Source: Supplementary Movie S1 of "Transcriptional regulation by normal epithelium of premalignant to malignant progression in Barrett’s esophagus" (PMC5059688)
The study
The authors grow two human esophageal epithelial cell lines separately or mixed together, and compare gene expression, proliferation and motility. CP-D are hTERT-immortalized cells from high-grade dysplasia of Barrett's esophagus and stably express GFP; EPC-2 are hTERT-immortalized normal esophageal keratinocytes and stably express the red protein FP635.

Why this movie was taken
It is the representative recording of CP-D cells in mono-culture, with no EPC-2 cells added; companion movies show EPC-2 alone and the two lines together. Nuclei are stained with Hoechst 33342 (blue); green should be the GFP of CP-D cells. The colours are not spelled out in the movie caption, so this is inferred from the methods. Single panel, wide-field fluorescence with a 20x objective, filmed after about 24 h of culture. One image every 5 min for 1 h (13 frames; the printed clock runs from 0 to 60 min). Scale bar 50 µm.

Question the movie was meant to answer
How do individual CP-D cells move over one hour when cultured alone, in terms of speed, net displacement and directionality?

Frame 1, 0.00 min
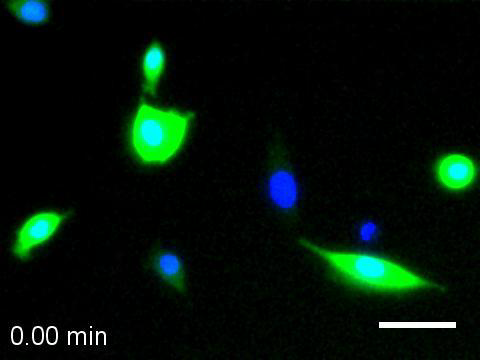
These are CP-D cells, an immortalized line from dysplastic Barrett's epithelium, plated sparsely enough that most have no neighbour to hold on to. A lone epithelial cell on a dish typically crawls by pushing out a lamellipodium through actin polymerization, gripping the substrate with integrin adhesions, and pulling up its rear by myosin contraction. How stably it keeps one front sets its directionality. Hoechst marks each nucleus, a convenient tracking point, and GFP presumably fills the cytoplasm, so the hour can reveal speed, net displacement and persistence without EPC-2 cells present.

The population starts out heterogeneous. One cell is stretched into a spindle about 100 µm long, with a tapering process at each end, so it is adhered along one axis but has no obvious single front. Another is broadly spread with angular corners, probably anchored under tension, and a small cell's tail reaches toward it, perhaps in contact. A round cell about 25 µm across is weakly spread: newly attached, detaching or preparing to divide; its single, undivided nucleus does not decide which. GFP varies widely: one large, flat nucleus sits in barely labelled cytoplasm, so that cell is probably a low expressor. The GFP-negative nuclear body beside the spindle may belong to a dead cell, but it is nearly as large as the small cell's nucleus (about 85–90 against 100 µm²), so a living cell without GFP is also possible. Direction of travel cannot be read from one frame.

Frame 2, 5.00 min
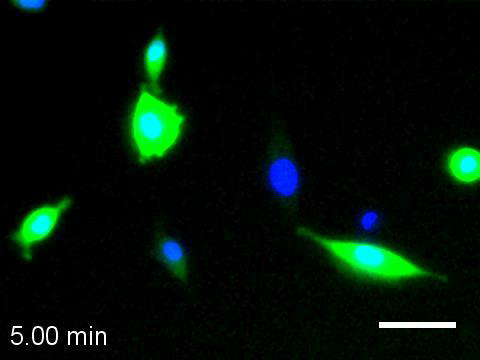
Once the near-uniform shift of much of the field is discounted (about 7 µm, shared by the spindle cell and the suspected dead nucleus, so probably stage drift), only some CP-D cells are truly crawling. The cell at the left margin moves its nucleus about 5 µm away from its upper tip. That tip stays nearly fixed relative to the drift reference and is drawn into a thin, bulb-ended tail, while the opposite end reaches forward as two short processes. This suggests a still-adhered rear being stretched by contraction and a front that has split. The small cell's nucleus advances only 2–3 µm toward the broad cell, trailing a tapered tip, and the broad cell's nucleus moves about as far the same way, so the pair gets no closer.

The broad cell also withdraws its right-hand corner and roughens its edge with small protrusions, probably rapid cycles of actin extension and adhesion release. The spindle stays anchored, changing little beyond its tips. The round cell shifts about 7 µm sideways, a direction no other cell shares, without visible protrusion on the side in view, so weak attachment and passive movement are plausible. Five minutes cannot establish persistence.

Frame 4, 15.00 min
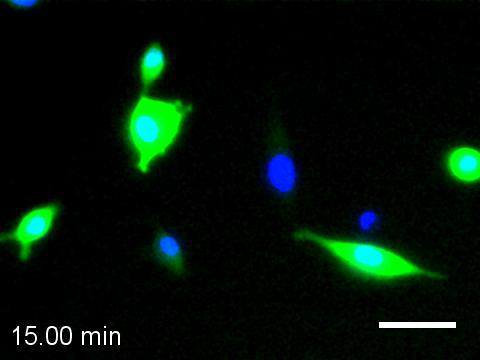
The left-margin cell now completes the second half of a crawling step: its stretched rear lets go. The thin tail still holds at 10 min, then draws in by about 8 µm by 15 min, while the nucleus advances 3–4 µm, nearly all of it with the release. Adhesions there probably yielded to myosin tension. Both front processes persist, one extending out of view, so the front remains split.

The small cell and the broad cell shift together by about 4 µm by 10 min, the small one toward its neighbour and the broad one away from it, so their nuclei stay about 48 µm apart; by 15 min the small cell has gained 2–3 µm as its rear shortens. A narrow bridge seems to join them. The broad cell meanwhile pushes out a new process about 8 µm long on the far side and re-extends its ragged right corner, so competing protrusions leave its nucleus only about 3 µm displaced.

The large-nucleus cell edges 2–3 µm along its faint, long process. The spindle body and the suspected dead nucleus stay put. The round cell also holds its new place, so its earlier slip was a single brief event that left it attached.

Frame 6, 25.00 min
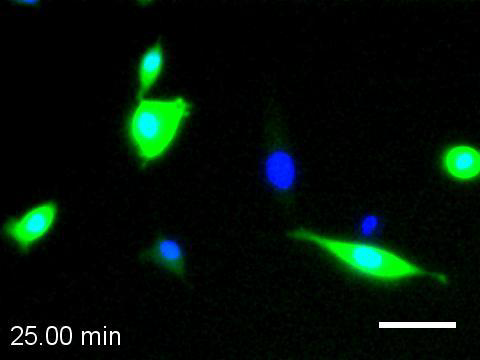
CP-D cells are remaking their fronts without getting far. The left-margin cell loses both front processes by 20 min and rounds into a compact ellipse, its nucleus recoiling about 3–4 µm. By 25 min it spreads two short, broad lobes on the same side and the nucleus returns, leaving almost no net displacement. Front adhesions probably failed under myosin tension, yet the cell kept its polarity and restarted actin protrusion there; its earlier rear release therefore did not commit it to steady travel.

The small cell's bridge was not a firm junction: a gap opens at 20 min as the broad cell's facing edge pulls back about 4 µm, and they touch again by 25 min. The broad cell meanwhile abandons its far-side process, which thins to a short stub, probably a retraction fibre.

A dim-GFP cell gains a third, sideways protrusion. The spindle extends one tip slightly but holds its nucleus still, while the suspected dead nucleus slips about 3 µm, making it a poor drift reference.

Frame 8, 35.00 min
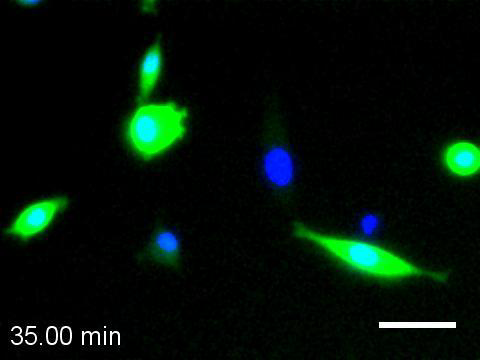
The left-margin CP-D cell now seems to reverse polarity, so the front it rebuilt at 25 min was not stable. At 30 min it still holds two processes there and its nucleus edges about 3 µm that way; by 35 min the lower process has withdrawn, the opposite, formerly trailing end has grown a process about 10 µm long, and the nucleus has moved back about 5–6 µm. Failure of the old front probably freed the rear to restart actin assembly, perhaps through redistributed Rac activity, which is not visible here.

The broad cell smooths its right corner by 30 min as its nucleus shifts about 5 µm away from the small cell, then pushes out small projections there again while absorbing its far-side stub. Their contact stays thin and ambiguous.

The dim-GFP cell retracts its lower tip as its nucleus advances about 4 µm, consistent with rear release. The spindle's upper-left tip shortens about 5 µm and splays, yet its body barely moves. Frequent repolarization costs these cells net displacement.

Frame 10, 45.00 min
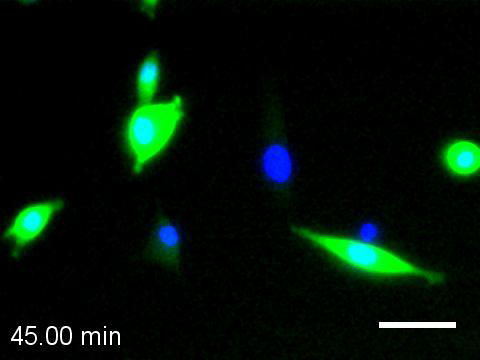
The left-margin CP-D cell's reversal was brief: the opposite-end process lasted only minutes. By 40 min that end pulls back about 7 µm while the lower front process regrows, and by 45 min the nucleus has moved about 4 µm toward this restored front. The opposite tip re-extends slightly, so the two ends probably still compete for actin assembly under shared myosin tension.

The small cell completes a cleaner step. Its tail shortens by roughly 10 µm by 40 min, probably as rear adhesions let go, and its nucleus travels about 6 µm, mostly during that release. Its front now meets the broad cell along a wider contact, though a true junction cannot be shown. The broad cell gathers its ragged edge into one corner and grows a process about 9 µm long at the opposite side, yet its nucleus hardly moves, consistent with opposing traction.

The dim-GFP cell's nucleus advances another 4 µm, and the large-nucleus cell keeps edging along its process by about 2 µm. The suspected dead nucleus travels 5–6 µm until it overlaps the spindle's outline, while the spindle itself only remodels its tips; it is either loose debris being moved or a GFP-negative cell that crawls. The round cell remains still.

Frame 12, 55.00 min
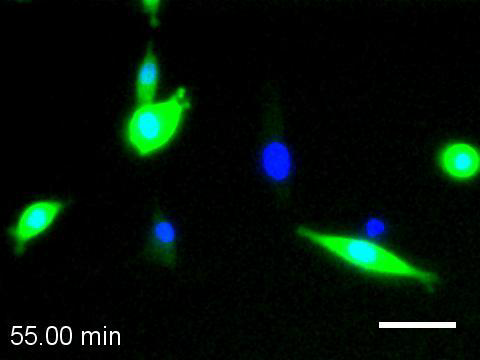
Front-back switching now looks like the left-margin CP-D cell's habit, so the restored front I described at 45 min was another temporary phase. By 50 min both front processes are gone, the opposite end has lengthened about 7 µm and the nucleus has shifted 4–5 µm that way; by 55 min the processes regrow and the opposite tip thins. Actin assembly probably alternates between ends under shared myosin tension.

The broad cell ends its tug-of-war: its lower process stretches thin at 50 min while the nucleus edges that way, then disappears by 55 min. The nucleus moves about 7 µm toward the opposite corner, where two projections form, consistent with adhesion release and recoil. Its contact with the small cell persists as the facing edge recedes and returns.

The small cell's nucleus pauses while its free tip re-extends about 4–5 µm. A neighbour, whose edge first showed at the margin at 25 min, extends a process toward that tip, without contact yet. The dim-GFP cell's nucleus advances a further 3 µm. The spindle's nucleus remains anchored and one of its tips forks, while the suspected dead nucleus slides about 5 µm along the spindle's body, out of step with its nucleus.

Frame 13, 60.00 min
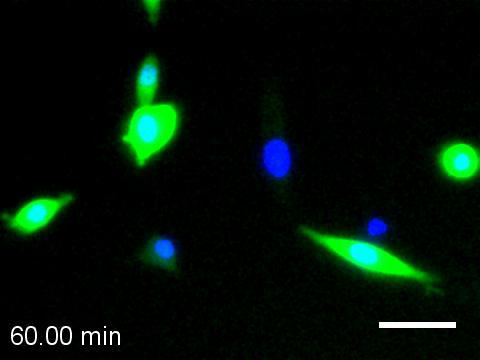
The lower dim-GFP CP-D cell makes the hour's largest single step: its thin upper process disappears and its nucleus jumps about 11 µm toward the broad opposite end. The abandoned side collapses by about 14 µm while the broad end advances only 3–4 µm, so this looks like sudden adhesion release followed by recoil onto the better-anchored side, rather than protrusion-led crawling. The side that let go was the one it had been advancing toward, and the jump undoes nearly all of the advance made since 25 min.

The broad cell switches sides again. Its two corner projections withdraw while its lower tip lengthens about 7 µm and a small spike appears beside it, yet its nucleus shifts only about 2 µm. The left-margin cell loses its lower process and regrows the opposite tip. The small cell's tail shortens about 6 µm, widening its gap from the incoming neighbour.

Over this hour persistence divides the cells. The left-margin, broad and dim-GFP cells paired brisk local steps with low persistence, probably from competing fronts; the small cell and the large-nucleus cell moved less briskly but kept one direction; the spindle stayed essentially anchored, as did the round cell after its slip in the first 5 min.

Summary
Sparsely plated CP-D cells move by cycles of protrusion, adhesion, contraction and rear release. Actin, myosin and adhesions are unlabelled, so that mechanism is inferred from shape.

Two behaviours appear after the early shared field shift. Switching cells step briskly and return. The left-margin cell releases its tail at 15 min, loses its front by 20 min and then alternates between its two ends through 60 min. The broad cell extends and withdraws competing corners, with little net travel. The lower dim-GFP cell advances from 30 to 55 min, then recoils about 11 µm at 60 min.

Persistent cells keep one direction. The small cell approaches the broad cell in steps, closing their nuclear distance from about 48 to 34 µm; their contact widens by 45 min and lasts to 60 min. The barely labelled cell with the large nucleus creeps in a constant direction throughout, along its faint, long process. The spindle remodels its tips while its body stays nearly anchored. The round cell slips about 7 µm in the first 5 min, then stays nearly still and does not divide. The GFP-negative nucleus beside the spindle moves several micrometres onto and along it after 35 min, so it is not a fixed landmark, and whether it is dead is unsettled.

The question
The movie answers this for individual cells. From 5 to 60 min, after the early drift, mean nuclear speed was about 0.6 µm/min in the left-margin, broad and dim-GFP cells, 0.35 in the small cell and 0.25 in the large-nucleus cell; the spindle and round cells' 0.2 is probably close to the tracking floor. About a quarter of the five active cells' 5 min steps reached 3 µm or more. Net displacement was roughly 17 µm for the small cell, 11–13 µm for the large-nucleus cell, 7–8 µm for the left-margin cell, about 5 µm for the dim-GFP cell and 3–4 µm or less for the broad and spindle cells. Directionality (net divided by path) was about 0.9 in the small and large-nucleus cells, but 0.2 in the left-margin and dim-GFP cells and 0.1 in the broad cell. The fastest cells were therefore not the ones that travelled farthest. The 15, 35, 45 and 60 min frames show this best. Few cells, 5 min sampling, residual drift and one hour prevent a population estimate, and this movie alone allows no EPC-2 comparison.

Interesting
First, one of the two most steadily moving cells has the largest nucleus (about 350 µm², against 90–220 in the others tracked) and almost no GFP. It could be polyploid: CP-D is an aneuploid line [PMC3213018], and aneuploidy and tetraploidy in Barrett's tissue predict later cancer [PMC2883155]. It could equally be flatter, with low or silenced GFP. The steady movement is fairly certain, ploidy is speculative. Low GFP alone does not go with persistence, since the dim-GFP cell recoils. Integrated DNA content or chromosome FISH after tracking would test it, as would comparing motility in GFP-low and GFP-high sorted cells.

Second, the left-margin cell repeatedly swaps dominance between its ends. This could reflect competition for Rac-driven actin assembly under shared tension; in CHO cells, modelled Rac–Rho–paxillin oscillations reproduce such fast changes of direction [PMC10014943]. The switching is clear, but a regular rhythm is not established. A Rac biosensor imaged every 10–20 s, with mild myosin inhibition, would test it; low-light controls should exclude phototoxicity.

Third, the small cell closes on the broad cell, while an incoming neighbour extends toward the small cell. In the first 10 min the small and broad cells also shift together, as if mechanically linked. Attraction or adhesive chain formation is possible, but coincidence is equally plausible with so few cells. Many pairs compared with randomized tracks, plus E-cadherin imaging and blockade, would decide.

